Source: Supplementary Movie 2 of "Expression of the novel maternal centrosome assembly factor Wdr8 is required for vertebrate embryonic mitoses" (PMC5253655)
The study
The authors knock out the gene Wdr8 in medaka fish (Oryzias latipes), inject mRNAs into one-cell zygotes, and film the early cleavage divisions to test what the maternally supplied Wdr8 protein does and where it sits in the cells.

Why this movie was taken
It is a control for films of EYFP-tagged human Wdr8. A wild-type (Cab strain) zygote expresses EGFP alone, with no protein fused to it, from mRNA injected about 10–15 min after fertilisation. Green is EGFP; the grey image is probably transmitted light (not stated). One live zygote, still in its chorion, is filmed by confocal microscopy with a 20x water objective, as maximum projections of z-stacks (2–3 µm steps). The caption gives the period as the one- to 4-cell stages. Images were taken every 37–49 s; whether the file keeps every image is not stated. No clock or scale bar is visible in the frames shown.

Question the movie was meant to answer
Where in the cells is EGFP alone found, and does its distribution change as the cells go through their divisions?

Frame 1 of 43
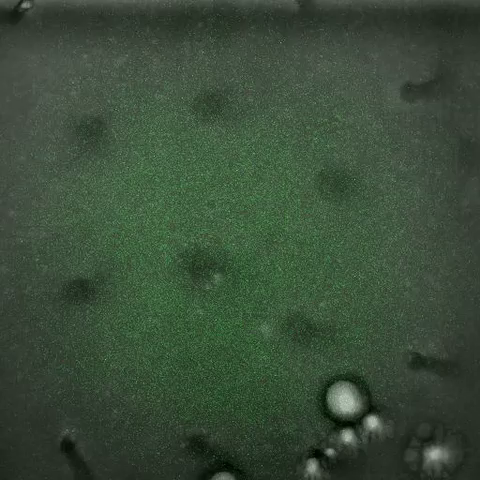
A medaka zygote is beginning its life on maternal stores: a disc of clear cytoplasm, the blastodisc, sits on a large yolk. In medaka generally, cleavage is meroblastic, so furrows cut the disc but not the yolk, and the early divisions are fast and synchronous, running on maternal RNA and protein before the embryo's own genome is broadly active. Each division needs centrosomes to organise large asters and a bipolar spindle, and Wdr8 serves that assembly step. This wild-type embryo tests the tag alone. Its ribosomes have translated the injected mRNA into EGFP, a small inert protein that should diffuse freely and can pass nuclear pores, so any concentration at centrosomes or spindles would warn that tagged-Wdr8 signal was not specific.

For now EGFP fills the disc as a weak, broad haze that fades toward its margin, where the cytoplasm probably thins, with no convincing focus, aster or spindle. No furrow crosses the disc, which fits the one-cell stage, though the cell-cycle phase cannot be read. The bright round bodies near the margin are probably oil droplets of the egg. The scattered dark patches are probably villi of the overlying chorion shading the signal, so they should not be taken for nuclei excluding EGFP.

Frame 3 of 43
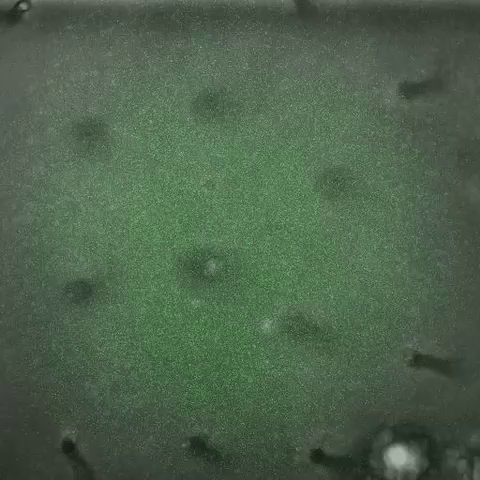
The zygote is probably still sorting its contents, clearing oil from the animal pole while cytoplasm gathers there. The largest droplet and its smaller neighbours move away from the blastodisc over both steps, some leaving view, and the large one blurs as it probably travels down the curved yolk surface. In medaka generally, this ooplasmic segregation carries oil droplets toward the vegetal pole along a parallel microtubule array in the thin cortical cytoplasm, while actin-dependent streaming feeds the blastodisc. Rotation of the egg or buoyancy could also shift droplets, but the EGFP-filled disc stays broadly in place, which argues against a large rotation.

The dark patches hold still as the droplets pass, supporting their reading as chorion villi. EGFP itself strengthens by about a tenth in the disc but not over the yolk outside it, so this is not just the brightening transmitted image showing through. Translation, maturation of EGFP or cytoplasm flowing in could raise it, but clearer optics could raise both signals, so no cause is shown. EGFP remains diffuse, with no focus or furrow, so the one-cell stage continues.

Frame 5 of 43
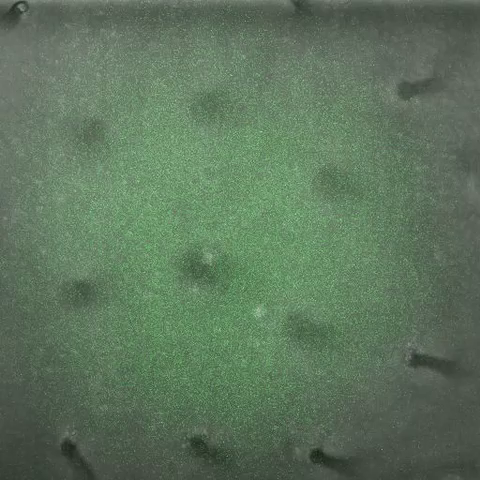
The zygote finishes clearing its last large oil droplets from the visible animal region. The big droplet and its neighbours slip past the margin in the first step and are gone by the second, in line with the segregation described earlier. Two small bright bodies over the blastodisc drift together the opposite way, and far more slowly, while the chorion villi stay put. They therefore belong to the zygote or the space just above it, perhaps as small inclusions carried by streaming cytoplasm or as polar bodies on the surface. The unequal speeds suggest that the droplets are not moving just because the whole egg is turning, although a slight rotation could still account for the small drift.

EGFP stays diffuse through the disc, with no aster- or spindle-like focus and no furrow; the two bright bodies carry no extra EGFP. EGFP rises by roughly another fifth in the disc while the yolk beyond it gains none. The rise therefore belongs to the EGFP signal, and continued translation is plausible, but inflowing cytoplasm or clearer optics could also produce it.

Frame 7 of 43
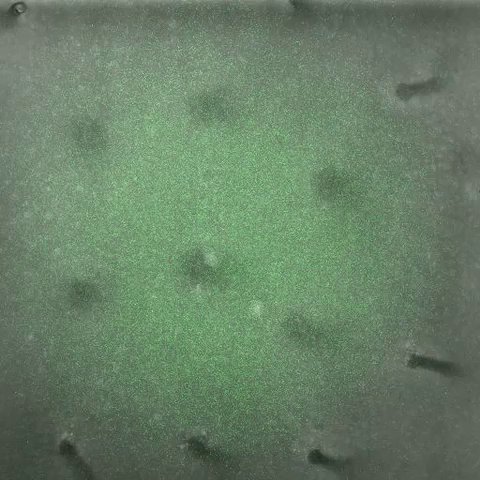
The zygote is probably still drawing cytoplasm into its blastodisc, though the change is small. The two bright bodies, which earlier drifted together, now edge slightly toward each other, and a fainter third body beside the central villus moves in step with the nearer one. Sliding the whole egg would carry all three the same way, so this weakly favours local flow; in medaka, actin-dependent streaming and cortical contraction can both move inclusions. The movements are close to the limit of what can be measured, and the bodies' identity and depth remain unknown.

EGFP rises by less than a tenth over the middle of the disc and hardly at all at the margin. Ongoing translation or a domed centre that brings cytoplasm closer to the objective could do this, and neither needs EGFP to bind anything. A longer light path alone would do little, because the maximum projection keeps the brightest plane rather than adding planes together. There is still no furrow and no aster- or spindle-like focus, so the cell remains undivided and its cycle phase unreadable.

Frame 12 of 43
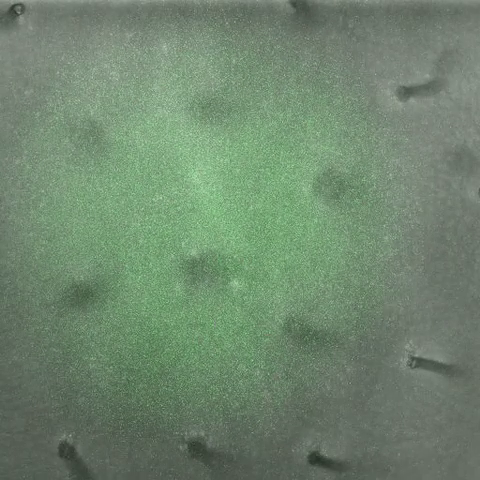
The zygote is probably rounding its blastodisc up as it nears first cleavage. The EGFP-filled cytoplasm withdraws step by step from the margin that the oil droplets once crossed, leaving greyer yolk beside the fixed chorion villi, while the opposite flank becomes greener. The two small bodies drift the same way as the retreating margin, so the egg is probably also turning or sliding slightly within its chorion. They keep closing on each other too, which a simple slide cannot explain; actin-dependent contraction or inward streaming could, although bodies at different depths would also seem to converge if the egg turned.

Midway through, a faint pale oblique band appears in the disc and persists. It might be the cortex or cytoplasm preparing to furrow, but there is no sharp groove and no pair of separated cells, so division is not shown. The band is broad and pale rather than a discrete EGFP focus, and local thickness or altered light scattering could produce it. EGFP therefore still shows no convincing centrosome or spindle enrichment.

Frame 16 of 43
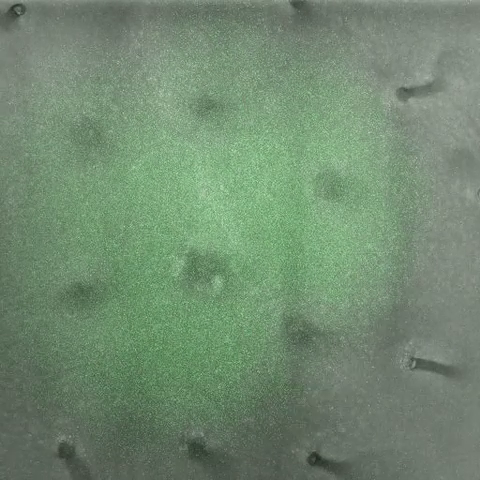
The zygote is probably beginning its first cleavage. Its smooth disc becomes two-lobed, with an indentation in the flank just beyond the central villus, roughly in line with the earlier pale oblique band. The shape change is gradual at first and becomes distinct in the last step, as one lobe gains a steep, shadowed edge, so the pale band was plausibly the early furrow. In fish embryos generally, asters from the separating spindle poles place the furrow and cortical actomyosin deepens it. No closed boundary yet separates two cells, and a second shadow running into the disc at a different angle leaves the exact cleavage plane uncertain.

The small body beside the central villus moves beneath it while this lobe spreads the opposite way, so a simple slide of the egg cannot explain both.

EGFP fills both lobes, weakening where the disc probably thins. It forms no paired foci or spindle even as division apparently begins, as expected of a freely diffusing protein.

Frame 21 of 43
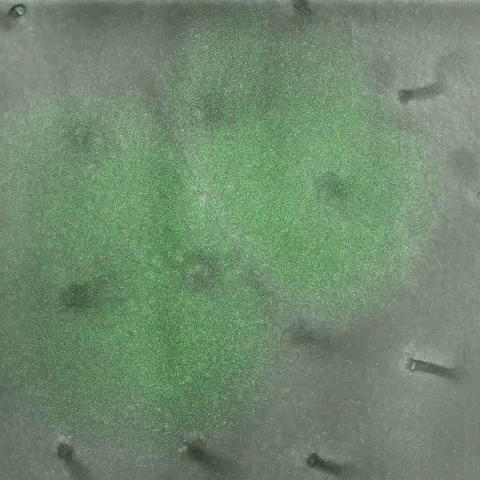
The zygote completes most of its first cleavage, becoming two large, rounded blastomeres. The oblique pale band was the furrow. A notch opens at its far end, opposite the one already present, late in the interval. Over the last two steps a greyer, EGFP-poor groove joins the two notches, and both cells bulge outward. A furrow that shows first over the middle of the disc and reaches its edges later fits fish cleavage generally, where asters position it and actomyosin contraction plus newly added membrane deepen and extend it outward. The cells may still be open to the yolk beneath, which this view cannot show.

The second shadow noted earlier did not become a furrow; similar stripes shift between frames, so it was probably uneven shading.

Both blastomeres inherit diffuse EGFP at broadly similar levels, with the dip at the groove explained by less cytoplasm there. No paired foci, spindle or midzone enrichment appears during cytokinesis, supporting the control, although faint centrosomal signal could be lost in the thick projection.

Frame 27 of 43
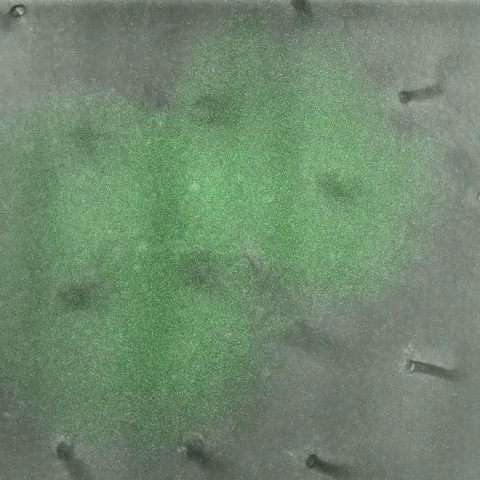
The two blastomeres finish rounding up, then relax and settle against each other. Their groove first sharpens into a thin, nearly continuous line between both notches. From about the middle of the interval the line fades from the far notch inward, until only a short cleft remains near the central villus. The steep rim of the neighbouring cell softens over the same period. In fish embryos generally, cortical tension rises during cytokinesis and falls afterwards, letting sister cells flatten and their new membranes adhere, so the gap between them probably closes by apposition. Furrow regression would also erase the line, but both notches persist. The membranes are unlabelled, so complete separation is not proven.

EGFP now appears continuous across the former groove, as expected if cytoplasm-filled cells press together or overlap in the projection; this does not show EGFP passing between them. A few tiny bright flecks lie near the old furrow, probably the earlier inclusions, rather than paired foci within each cell. No spindle or clear nuclear signal appears, and no second furrow has begun.

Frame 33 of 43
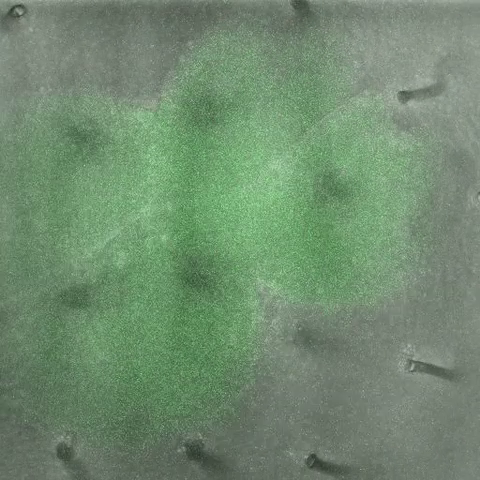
The two blastomeres finish settling together, then begin their second cleavage almost in step. At first the short cleft near the central villus closes further inward, leaving only a shallow notch, and the outlines soften. Both cells then firm up: their edges sharpen and the old notches become crisper, probably as cortical tension rises again. Faint pale stripes appear late in the interval, and by its end an oblique furrow runs across each cell, roughly at right angles to the first cleavage plane. The cell beyond the central villus is further along at its flank, where a curved edge sets off a bulging lobe.

In fish embryos generally, each new spindle lies parallel to the previous furrow, so its asters place the next furrow across it. Shared maternal cell-cycle timing keeps sister cells synchronous, and medaka divisions stay synchronous until about the 16-cell stage (PMC10834446). Two parallel furrows therefore suggest that each cell inherited centrosomes able to build a bipolar spindle, and the sharpened notches make regression of the first furrow less likely.

EGFP strengthens modestly, most over the centre of the disc, but stays diffuse. The pale stripes and the small round bodies beside the other cell's new furrow carry no extra EGFP, and no paired foci or spindle preceded them. Neither furrow is complete, so four separate cells are not yet shown.

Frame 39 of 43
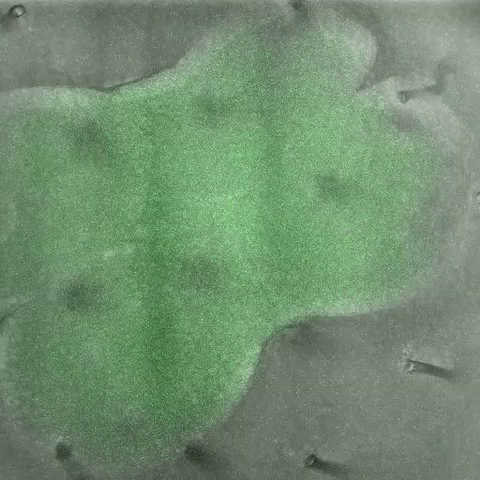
The embryo carries its second cleavage through to a four-lobed stage, then relaxes as it did after the first. Early on, both new furrows open as dark clefts at the outer flanks, nearly together, which fits furrows that reach the cell edges last. Their inner parts then fade, sooner in the cell beyond the central villus, leaving a flank notch in each and a short pale trace in the other cell.

From mid-interval the blastomeres spread outward, and the two first-cleavage notches widen into shallow curves. Falling cortical tension and adhesion between sisters probably drive this. The notches therefore sharpen and soften with each division, so their softening alone does not mean regression. Four fully sealed cells remain unproven without a membrane marker.

EGFP stays diffuse and similar across the lobes, without paired foci or spindles. The spreading rims look EGFP-poor, probably because their cytoplasm is thin. The broad dark stripes ignore the furrows and shift late, suggesting shading rather than EGFP redistribution.

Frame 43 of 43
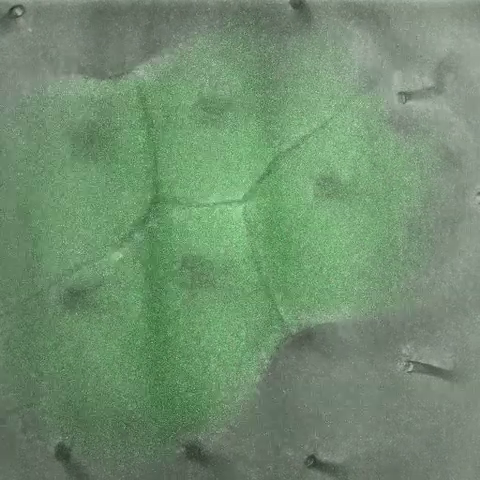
The embryo reaches a four-cell arrangement, its blastomeres pressing together along distinct boundaries. A short central contact emerges first, and the remaining boundaries then sharpen outward until five segments meet at two three-way junctions. The first-cleavage interface has reappeared, now bent into a zigzag, so its earlier fading was not regression. Each second-cleavage boundary joins it at a different junction. One diagonal pair of cells therefore touches, while the other pair is kept apart. This resembles the commonest four-cell pattern in medaka, in which one opposing pair touches and which made up 55% of 774 embryos in one study (PMC3131289). Tension and adhesion could set it.

The outer lobes flatten and the flank notch beyond the central villus fades as the lines sharpen. This argues against another round of mitotic rounding and favours adhesion, with membranes probably becoming steep enough to see edge-on; a small focus change could help. Openings to the yolk remain untestable.

EGFP fills all four cells without paired foci, spindles or clear nuclear enrichment. It is strongest near the centre, weakens toward the thin rims and dips only slightly at the boundaries, which are drawn mainly by transmitted light. Across two divisions it shows no resolvable centrosome targeting, supporting the control within the limits of this projection.

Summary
A medaka zygote divides on maternal supplies. In fish generally, cytoplasm gathers at the animal pole, asters position furrows, and cortical actomyosin cuts the disc while the yolk stays undivided. No clock is visible, so I give frame numbers. If every image was kept, the movie spans about 26–34 min. The roughly 17–21 frames between matching furrow stages would then be 10–17 min, short for medaka (about 36 min between the first two metaphases at 24–25 °C, PMC10834446), so images were probably skipped.

Oil droplets left the animal region in frames 1–5, and the disc contracted by about a tenth in area between frames 7 and 12. A pale furrow band appeared from about frame 10, the disc was two-lobed by 16, and two bulging blastomeres formed by 21. They relaxed against each other by 27–29, losing most of their visible boundary. Both started second furrows at about 31–33, nearly together and roughly perpendicular to the first. Four lobes spread by 39, and distinct boundaries separated four cells by 43. Such orderly division suggests working centrosomes and spindles, though neither was visible. Sealing from the yolk was not shown.

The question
EGFP alone is found throughout the cytoplasm, with no concentration at centrosomes, spindles, midzones or nuclei. It fills the single disc (frames 1, 7), both lobes during first furrowing (16), both cells during second furrowing (33) and all four cells (43). Its outline changes with cell shape, dipping at open grooves and thin rims, but this needs no binding or targeting. The companion film of EYFP-tagged human Wdr8 in a rescued mutant shows what targeting looks like: its dots stand about 30–80 display units above their surroundings through most of the divisions, whereas nothing here exceeds 9 and no such speck persists as a pair. The movie therefore answers clearly for overall distribution and excludes Wdr8-like dots. Weak or brief enrichment could still be hidden, because no centrosome or DNA marker identifies position or cycle phase.

EGFP in the disc rises by about half over frames 1–12, levels off, then gains roughly another sixth between about 25 and 37. The EGFP-poor yolk gains little, so the brightening grey image does not itself create this rise. Translation, EGFP maturation, cytoplasm inflow and clearer optics cannot be told apart.

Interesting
1. Sister cells seem to round and relax with each division: notches sharpen by frames 21 and 33 and soften by 27–29 and 39. Cyclic cortical tension could explain this. The shape change is fairly certain, its cause moderately so. Testing needs membrane and myosin reporters, tension measurements and mild myosin inhibition.

2. The four cells meet at two three-way junctions, so one diagonal pair touches (frame 43). The first-cleavage interface bends into a zigzag there. This resembles the commonest medaka four-cell pattern, 55% of 774 embryos in one study (PMC3131289), so it is unlikely to be a defect. Adhesion and tension could set it, and furrow offset could choose which pair touches; the cause is a guess. Membrane-labelled films with adhesion perturbed would test it.

3. Oil droplets leave about seven times faster than small bodies over the disc, which drift the other way (frames 1–5). Separate transport routes could explain this, but egg rotation and depth differences remain possible, so confidence is low. Tracking droplets in three dimensions against fixed villi, with microtubules or actin inhibited, would separate these.

